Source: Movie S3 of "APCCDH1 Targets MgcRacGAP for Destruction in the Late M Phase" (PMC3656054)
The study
The authors ask how the protein level of MgcRacGAP, a GTPase-activating protein needed for cytokinesis, is controlled through the cell cycle, and which parts of the protein matter for this. They use cultured cells, deletion mutants and fluorescent fusion proteins.

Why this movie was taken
NIH3T3 mouse fibroblasts were retrovirally transduced with a mutant MgcRacGAP lacking its C-terminal residues 537–632, fused to mCherry. A companion movie shows the full-length protein filmed the same way. Single panel: red is the mCherry fusion protein (brighter means more of it), overlaid on a grey transmitted-light image that looks like phase contrast. There is no separate cell cycle marker in this movie. Nikon Biostation, ×20 objective, one image every 15 min. The file repeats images: about 122 of its 900 frames are distinct. No clock or scale bar is visible in the frames supplied, and total duration is not stated.

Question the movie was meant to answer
How does the red signal of the truncated protein behave, in level and location, as individual cells go through the cell cycle and divide?

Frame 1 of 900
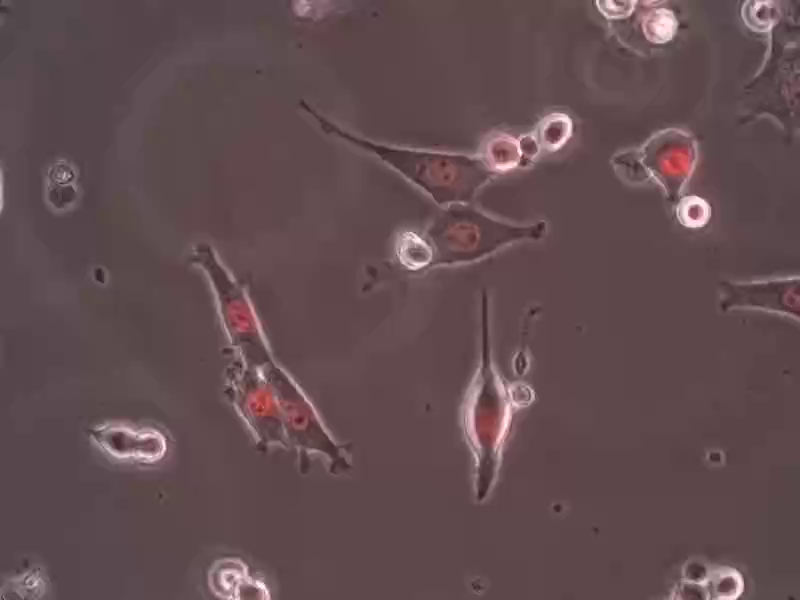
These NIH3T3 fibroblasts carry a truncated MgcRacGAP fused to mCherry. In other work, the full-length protein pairs with the kinesin MKLP1 to form centralspindlin, which bundles microtubules between separating chromosomes and, through Ect2, helps switch on RhoA for the furrow. Its GAP domain acts on Rac and Cdc42. Many such division proteins are made before mitosis and destroyed afterwards, often by APC/C-driven ubiquitination, so that G1 starts with little of them. If residues 537–632 hold a destruction signal, daughters should stay bright after division; if not, their signal should fall. Because the retrovirus probably drives expression steadily, changes in mCherry should mostly reflect protein stability, though dilution and cell shape also matter.

At the start, most of the spread, elongated fibroblasts are in interphase and hold the fusion protein in their nuclei, with darker nucleolus-like spots inside, so the truncation still allows nuclear accumulation. Brightness differs between neighbours, even among the three touching cells, which could reflect cell cycle stage or unequal transgene dose; one frame cannot separate these. No cell shows a clear furrow with midzone signal. The round, refractile cells, including a two-lobed pair, may be dividing, poorly attached or dying.

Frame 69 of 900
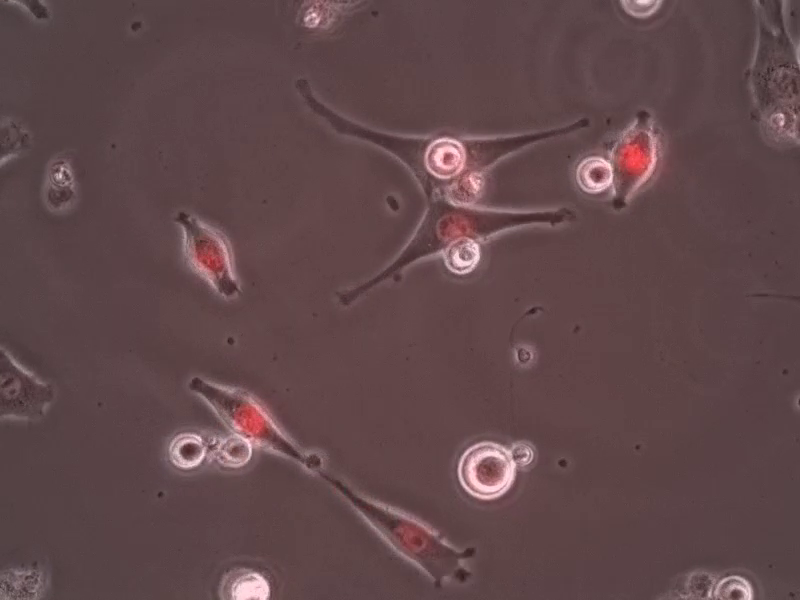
Over roughly two hours (about nine distinct images), the fibroblasts mostly migrate and change shape, and none clearly completes division. The spindle-shaped cell pulls in its long processes and rounds up early, then stays round with dim, diffuse mCherry and no furrow. It is probably in mitosis, where nuclear envelope breakdown would release the nuclear fusion protein into the cytoplasm, but two hours is long for NIH3T3 mitosis, so delay or detachment remains possible.

Rounding alone does not prove mitosis: the brightest cell also looks rounded for most of the interval, then re-spreads as one cell, still bright. In the former trio, one cell breaks contact and recoils into a compact shape, while the other two crawl apart, joined by a thin strand that could be a contact or a remnant bridge.

The trio's nuclei keep their mCherry, and their differences largely persist, so the truncated protein shows no obvious loss in interphase. Its stability after mitosis is still untested.

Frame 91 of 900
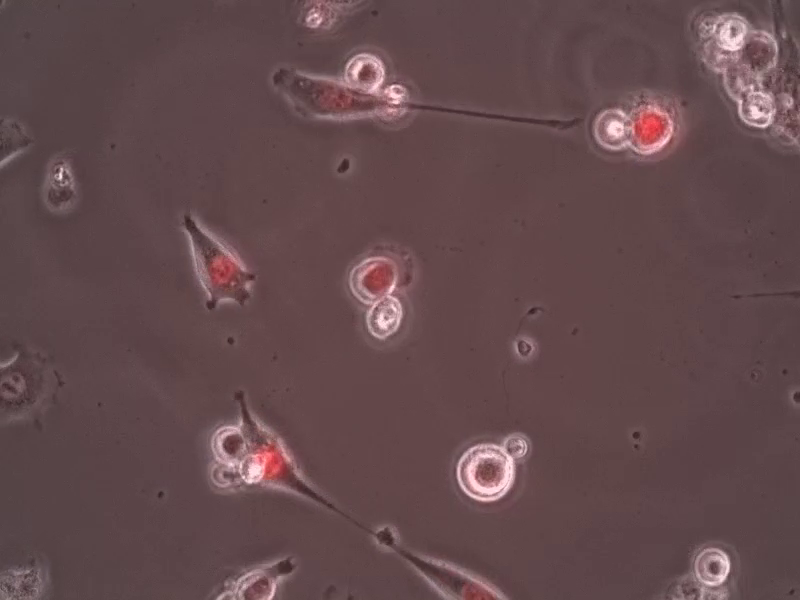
Over about 45 minutes (roughly three image steps), the fibroblasts change adhesion and shape without visibly dividing. The two broad cells that were touching let go of each other. The upper one contracts into a narrow body with a long, thin process, while its partner first stretches out, then pulls in both ends and rounds up. That cell's mCherry still forms a compact, central patch and looks somewhat stronger. Rounding could brighten it by thickening the cell, so this is not evidence of new protein. It may be entering mitosis, but only a furrow or two daughters would show it.

The brightest cell rounds up again after spreading a fan-like lamella, and keeps its strong signal. Repeated rounding without division suggests unstable adhesion, or perhaps altered Rho/Rac balance from the overexpressed fusion. The large, dim round cell still has no furrow, making ordinary mitosis less likely there. Interphase nuclei retain the truncated protein, but its fate after division remains untested.

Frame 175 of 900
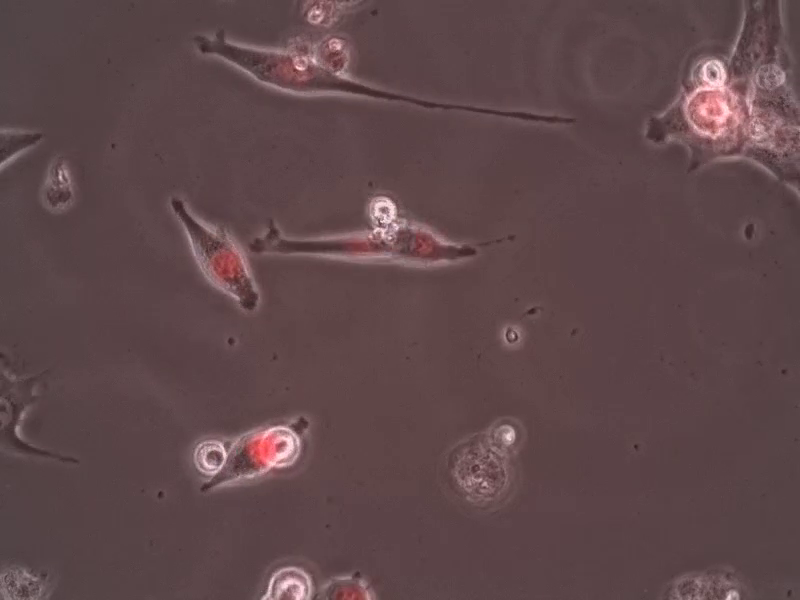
The fibroblast that had just rounded up divides, giving the first direct test of the truncated protein after mitosis. It stays round for about an hour, its mCherry becoming more diffuse, consistent with nuclear envelope breakdown, and then two daughters lie side by side next to an attached round body. They re-spread in opposite directions, so this cell completes furrowing despite carrying the truncation. No midzone signal is resolved, but 15-minute sampling could miss it.

About 1.75 hours after separation, both daughters still hold mCherry in central, nucleus-like patches at close to the level they had just after cleavage, probably re-imported as their envelopes reformed. Early persistence hints that the truncation escapes rapid mitotic-exit destruction, but slower G1 loss remains possible.

The large, dim round cell abruptly flattens into a grainy, immobile remnant without dividing, so it was probably dying, perhaps after mitotic arrest, rather than in normal mitosis. The brightest cell joins the neighbouring cluster still round, and by the end its mCherry has spread from a compact patch through most of its body, so it may be entering mitosis.

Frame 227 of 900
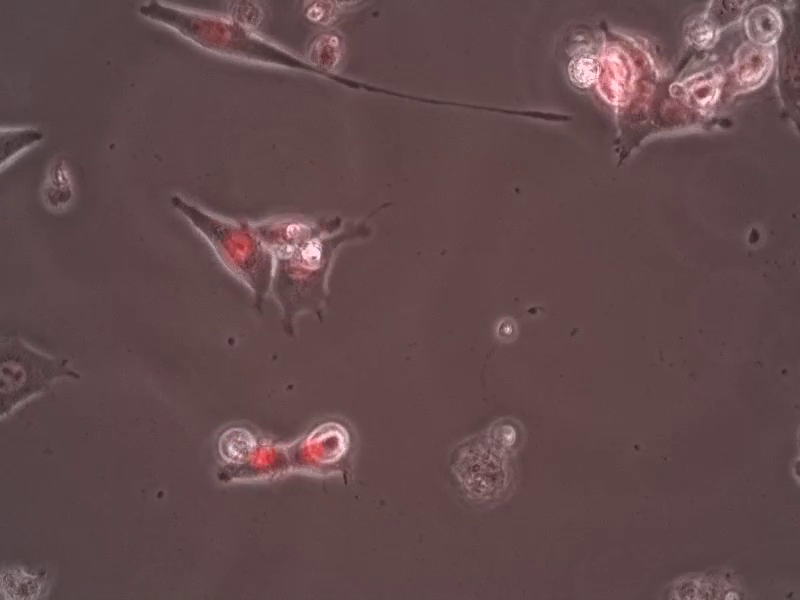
A second labelled fibroblast, the bright one flanked by two round bodies, goes through division within this interval of about 1.75 hours. It retracts its ends and stays round for roughly 35 minutes with mCherry spread through much of the cell, then splits into two lobes by the next image, so rounding is slower than furrowing. Both daughters inherit strong mCherry and, while re-spreading, hold it in compact, probably nuclear patches. In the upper cluster a dim, large round cell also splits in two. The brightest cell beside it, its mCherry diffuse, opens into two lobes that then settle back into one outline, so it may have begun cleavage without finishing, though neighbours hide any furrow.

The earlier daughter pair tests longer persistence. They touch a neighbour, then recoil; one briefly rounds and re-spreads without dividing, probably a change in adhesion or tension. About 3.5 hours after separation both retain mCherry, though overlying refractile bodies make its level hard to judge. In the companion full-length movie, daughter nuclei fall to near background within about two hours, so this argues against the same early-G1 loss here.

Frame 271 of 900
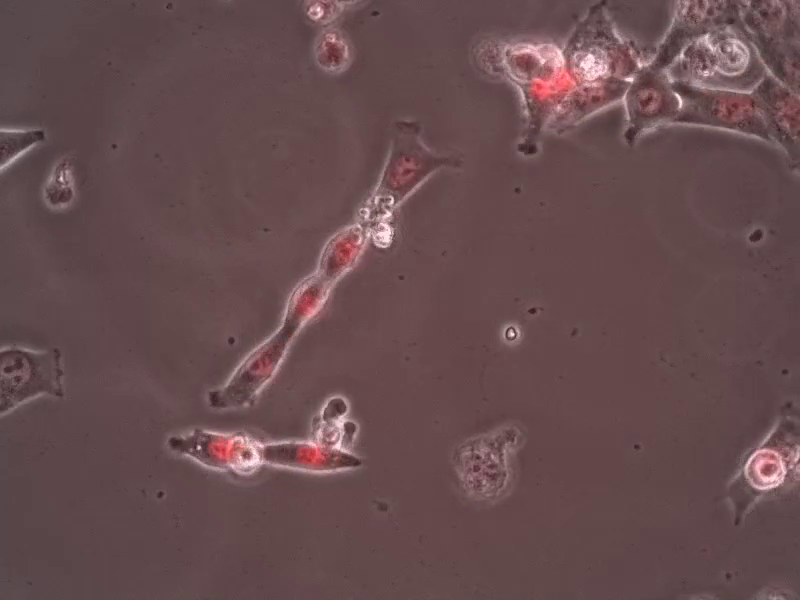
Two more fibroblasts divide within about 1.5 hours. The long-process cell and the bright neighbour of the first daughter pair both pull in and round up within a single image step, the former being drawn along its anchored process toward the upper cluster. Their mCherry then fills much of each round cell, as expected once the nuclear envelope breaks down. The long-process cell is already two-lobed one image later. The neighbour splits an image after that, and its daughters re-spread over the next half hour.

These newest daughters concentrate mCherry into compact patches, probably by nuclear re-import. That can brighten the nuclei without new synthesis. No distinct midzone signal is resolved. In the cluster, the brightest cell's diffuse mCherry also gathers again, into two touching compact patches, which would suit nuclei re-forming after an incomplete or hidden division.

The first daughter pair now flanks the newest daughters in a chain and is easier to judge: both nuclei still hold mCherry, with dark nucleolus-like spots, roughly 5 hours after separation. They are about half as bright as the newest daughters, as their mother already was, so transgene dose probably explains most of the difference. The second pair also remains bright. Repeated retention makes rapid post-mitotic clearance unlikely for this truncation, though slow loss remains possible.

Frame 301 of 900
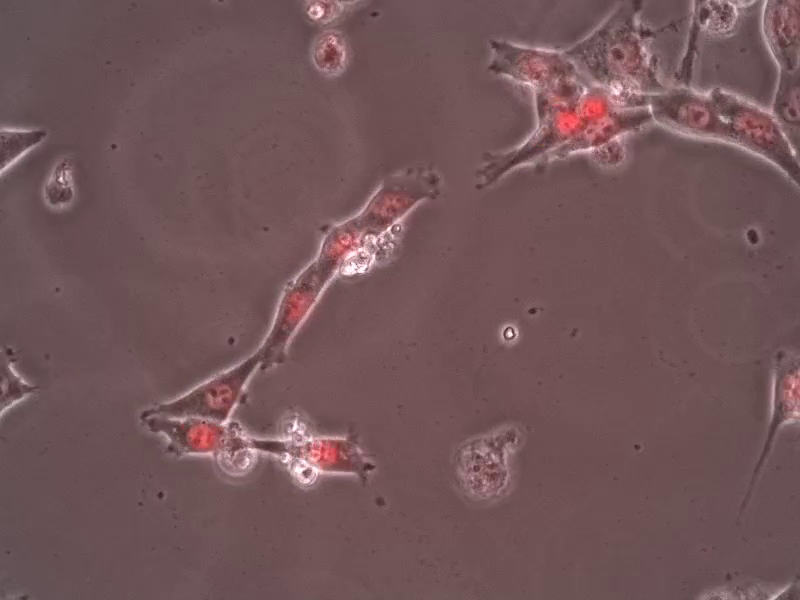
The fibroblasts spend this roughly one-hour interval adjusting adhesion, with no furrowing resolved, and the earlier daughters keep their fusion protein. The upper cell of the first pair pulls in its fan-like front within one image step, then extends a new lamella over the next 45 minutes. Its sister crawls onto a daughter of the second pair. Both still hold nuclear mCherry about 6 hours after separating, further evidence against rapid early-G1 loss. The second pair also stays bright at about three hours. A thin strand between those two could be a stretched contact or an unsevered bridge.

In the upper cluster, the brightest cell's two compact, nucleus-like patches come clear of an overlying body and lie side by side. They could be daughter nuclei after an obscured division, or one binucleate cell. Failed cytokinesis is plausible because MgcRacGAP is needed for it, but no furrow or boundary is clear here.

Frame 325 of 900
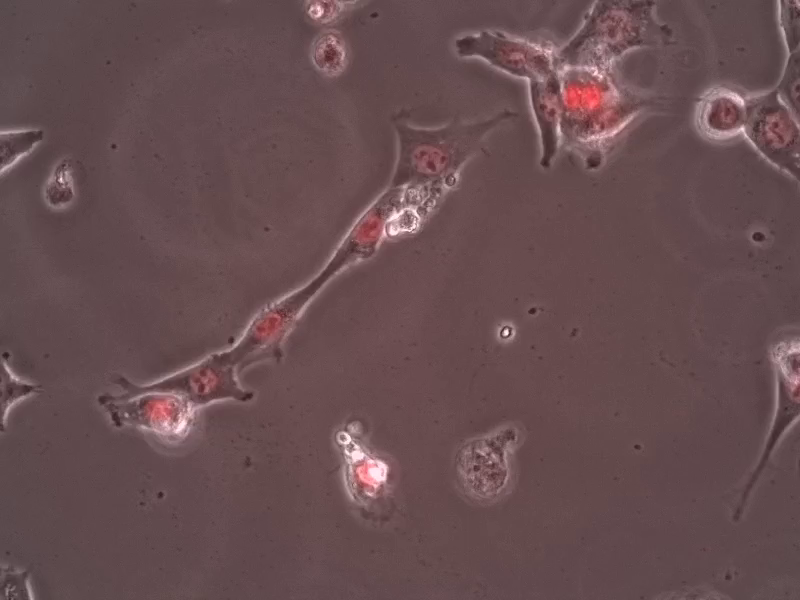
The two daughters of the second division finally part, about four hours after furrowing. As they crawl away from each other, the strand between them thins over two image steps and is gone by the third; the free daughter then sits compact and detached, while its sister draws in against the neighbouring cell. That suggests the strand was under tension. It may have been a late intercellular bridge, which centralspindlin normally helps organise, or just a stretched adhesion; no mCherry midbody spot is resolved to decide. Both daughters keep bright mCherry, though rounding and refractile bodies exaggerate it.

In the upper cluster, the two brightest nuclei shift but stay paired, now pressed together in what looks like one cell outline, making a binucleate cell more likely. A neighbour to their side abruptly rounds up with diffuse mCherry, possibly entering mitosis.

The first pair, more than six hours after division, still holds dim nuclear mCherry, so any loss of the truncated protein is slow.

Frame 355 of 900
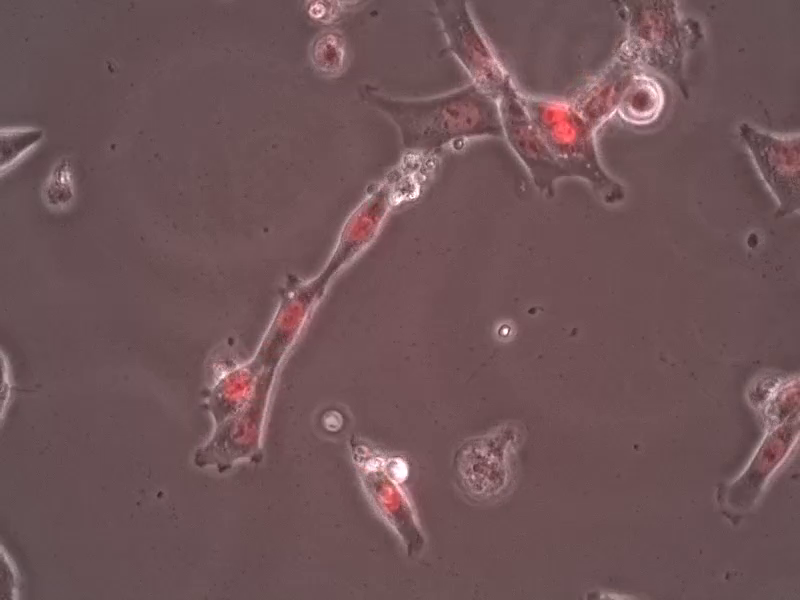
The labelled fibroblasts spend this roughly one-hour interval crawling, and no furrow is resolved. The candidate mitotic cell beside the upper cluster is drawn toward the cluster on a short stalk, then rounds again into a highly refractile sphere whose dim mCherry fills its centre. It stays rounded for the rest of the hour, so mitotic entry is a reasonable reading, although weak adhesion could also round it and only a furrow would decide.

The paired bright nuclei swing from side by side to nearly stacked while staying in contact inside one spreading outline, which strengthens the case for a binucleate cell. Failed cytokinesis or cell fusion could produce it.

In the chain, the strand between the two daughters of the neighbour's division narrows, then shortens as the lower group drops its long process and spreads a new lamella. It holds, so tension was probably relieved. The free second-pair daughter re-spreads, with mCherry again compact and nucleus-like. Even the first pair, nearly eight hours after division, keeps dim nuclear signal, so the truncated protein still shows no abrupt G1 loss.

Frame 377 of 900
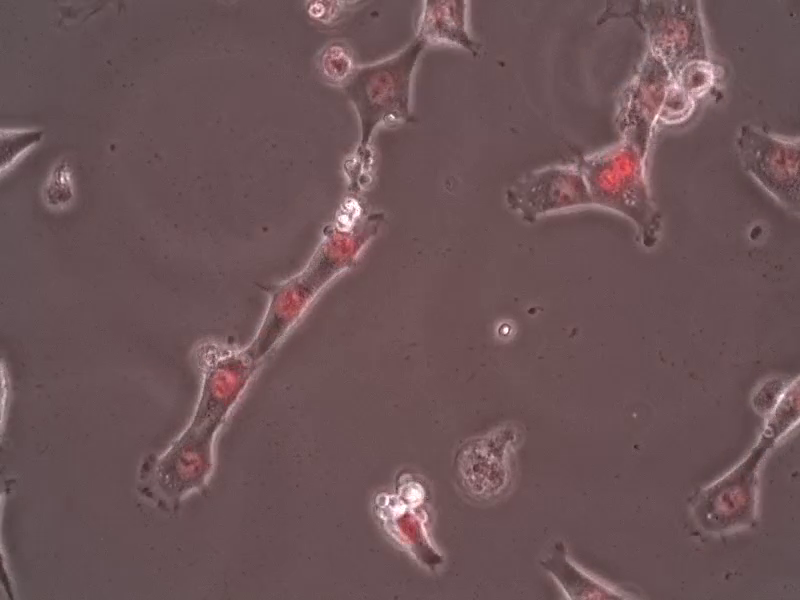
The upper cluster breaks into two groups as its fibroblasts pull apart, mostly within one image step of the roughly 45-minute interval. Cells elsewhere move at their usual pace in that step, so this is a sudden release of tension between contracting neighbours. The very bright cell leaves with a dim neighbour, and a clear boundary now separates the two. No boundary divides its own paired nuclei, which stay together and show dark nucleolus-like spots, so an interphase binucleate cell fits even better. How it arose remains unknown.

The refractile sphere beside the cluster becomes two similar round bodies in that same step, after more than an hour of rounding, and each then shows its own central mCherry. That is probably a division with the truncated protein shared between both halves; fragmentation of a dying cell would be less even, but re-spreading daughters are still needed to settle it.

The chain lengthens as its lowest cell crawls outward, and all four cells retain nuclear mCherry. The free second-pair daughter stretches, then contracts, still labelled. The truncated protein shows no abrupt post-mitotic clearance.

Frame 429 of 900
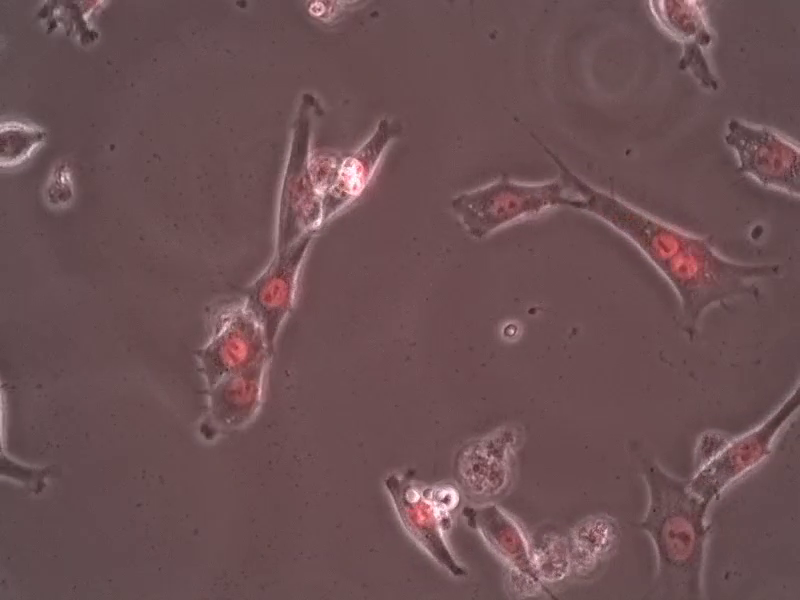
The fibroblasts rearrange their contacts over this interval of roughly 1.75 hours, and no new furrow appears. The dim cell above the chain recoils when its debris-laden strand parts, carrying the bodies back with it. It then spreads downward, drags out a thin trailing tether and rejoins the chain. Its protrusions probably re-formed soon after tension was released. The chain's lowest cell crawls slowly, then retracts onto its partner within one image step, stays bunched up for about half an hour and re-spreads as one cell with a single labelled nucleus, so adhesion probably failed.

The bright cell pulls free of the upper cluster and elongates. Its two nuclei stay touching in one undivided cytoplasm, strongly supporting a binucleate interphase cell. The two round bodies beside the cluster stay paired for about an hour, each labelled, then begin to flatten against their neighbours before the cluster recoils out of view. Dying fragments would not spread, so a division remains likelier, although the boundary between them blurs and cleavage may be incomplete.

The chain's daughters still hold mCherry 5.5 to 10 hours after division, and the free second-pair daughter at more than seven, so the truncated protein persists well beyond mitotic exit.

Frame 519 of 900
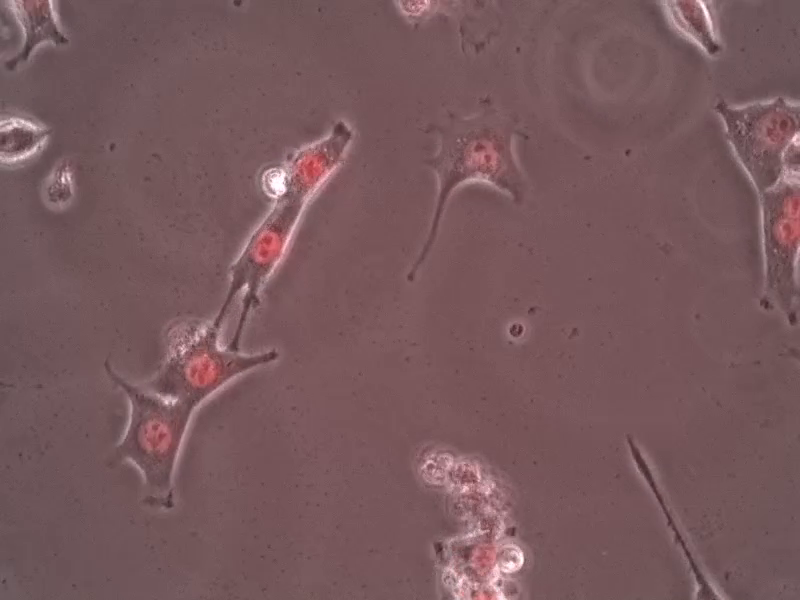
The chain behaves like a set of contractile cells pulling on one another, and no cell visibly divides in roughly three hours. Its top member is drawn out as the debris-carrying cell crawls away above it. The link between them thins to a thread and then parts, while the top member settles back against the next cell and puts out a new front. The next cell in turn draws away from the lower pair, leaving two thin tethers that are probably retraction fibres at old adhesions.

The binucleate cell's contact with its dim neighbour also gives way. It then retracts sideways, probably toward its anchored process, and re-spreads at the field edge with both nuclei still paired. The freed neighbour becomes polarised, with a broad front and long tail, so this cell can still migrate directionally.

A refractile body swings off the top chain cell, uncovering clear nuclear mCherry. The chain's nuclei remain labelled, in the traced daughters about eight hours or more after division. That covers much of a typical G1, although some cells may by now be nearing S phase and making new protein.

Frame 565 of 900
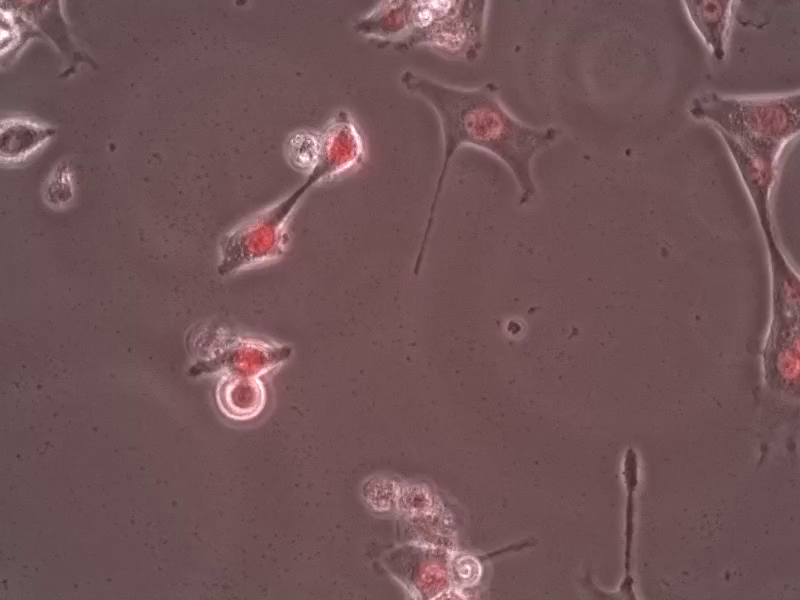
The chain breaks in two as the last tether between its upper and lower pairs parts within one image step, and no division is resolved over this interval of roughly 1.5 hours. Two steps later, the lowest cell pulls in its processes and rounds beside its partner. It partly re-spreads, then rounds again, with its mCherry now duller and less sharply nuclear. The first rounding fits lost adhesion after tension was released. The second could be mitotic entry or another adhesion failure, and only a furrow would tell.

The upper pair pulls apart along a narrowing link while the top cell contracts. Its nucleus looks brighter, but a thicker cell could explain this without new protein.

At the field edge, the two bright nuclei are seen still touching midway through the interval and again, partly cut off, at its end as their cell slides along the edge. The dimmer nuclei strung along the long process beside them belong to other cells, so the binucleate reading stands.

The chain's spread cells keep nuclear mCherry, about ten hours or more after division in the traced daughters.

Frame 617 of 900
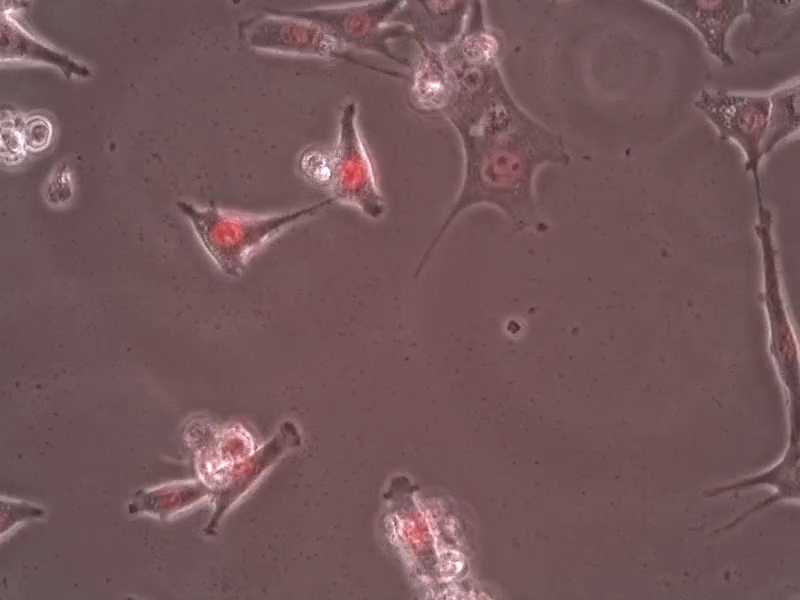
The chain's lower pair now divides, one cell after the other, so the lowest cell's second rounding was mitotic entry rather than adhesion failure. That cell splits within one image step, and its two round daughters both carry mCherry that condenses into compact, probably nuclear patches. They spread about 45 minutes later. In the next image its partner rounds up against them with bright, diffuse mCherry, and about half an hour after that it becomes two-lobed, one lobe sharp and labelled, the other still refractile and blurred. The two divisions fall about 1.5 hours apart.

By tracing, these neighbours are not sisters: the lowest cell descends from the first division and its partner from the second. The truncated protein therefore persisted from one mitosis to the next in both lineages, over about 15 and 14 hours, and the cells could still cleave. NIH3T3 cycles take around a day in other work (PMC4299496), so these are fast but plausible cycles.

The upper pair stays joined by a thin process, with nuclear mCherry bright. The broad, long-tailed cell's nucleus enlarges and dims, probably mainly by flattening, although slow turnover remains possible.

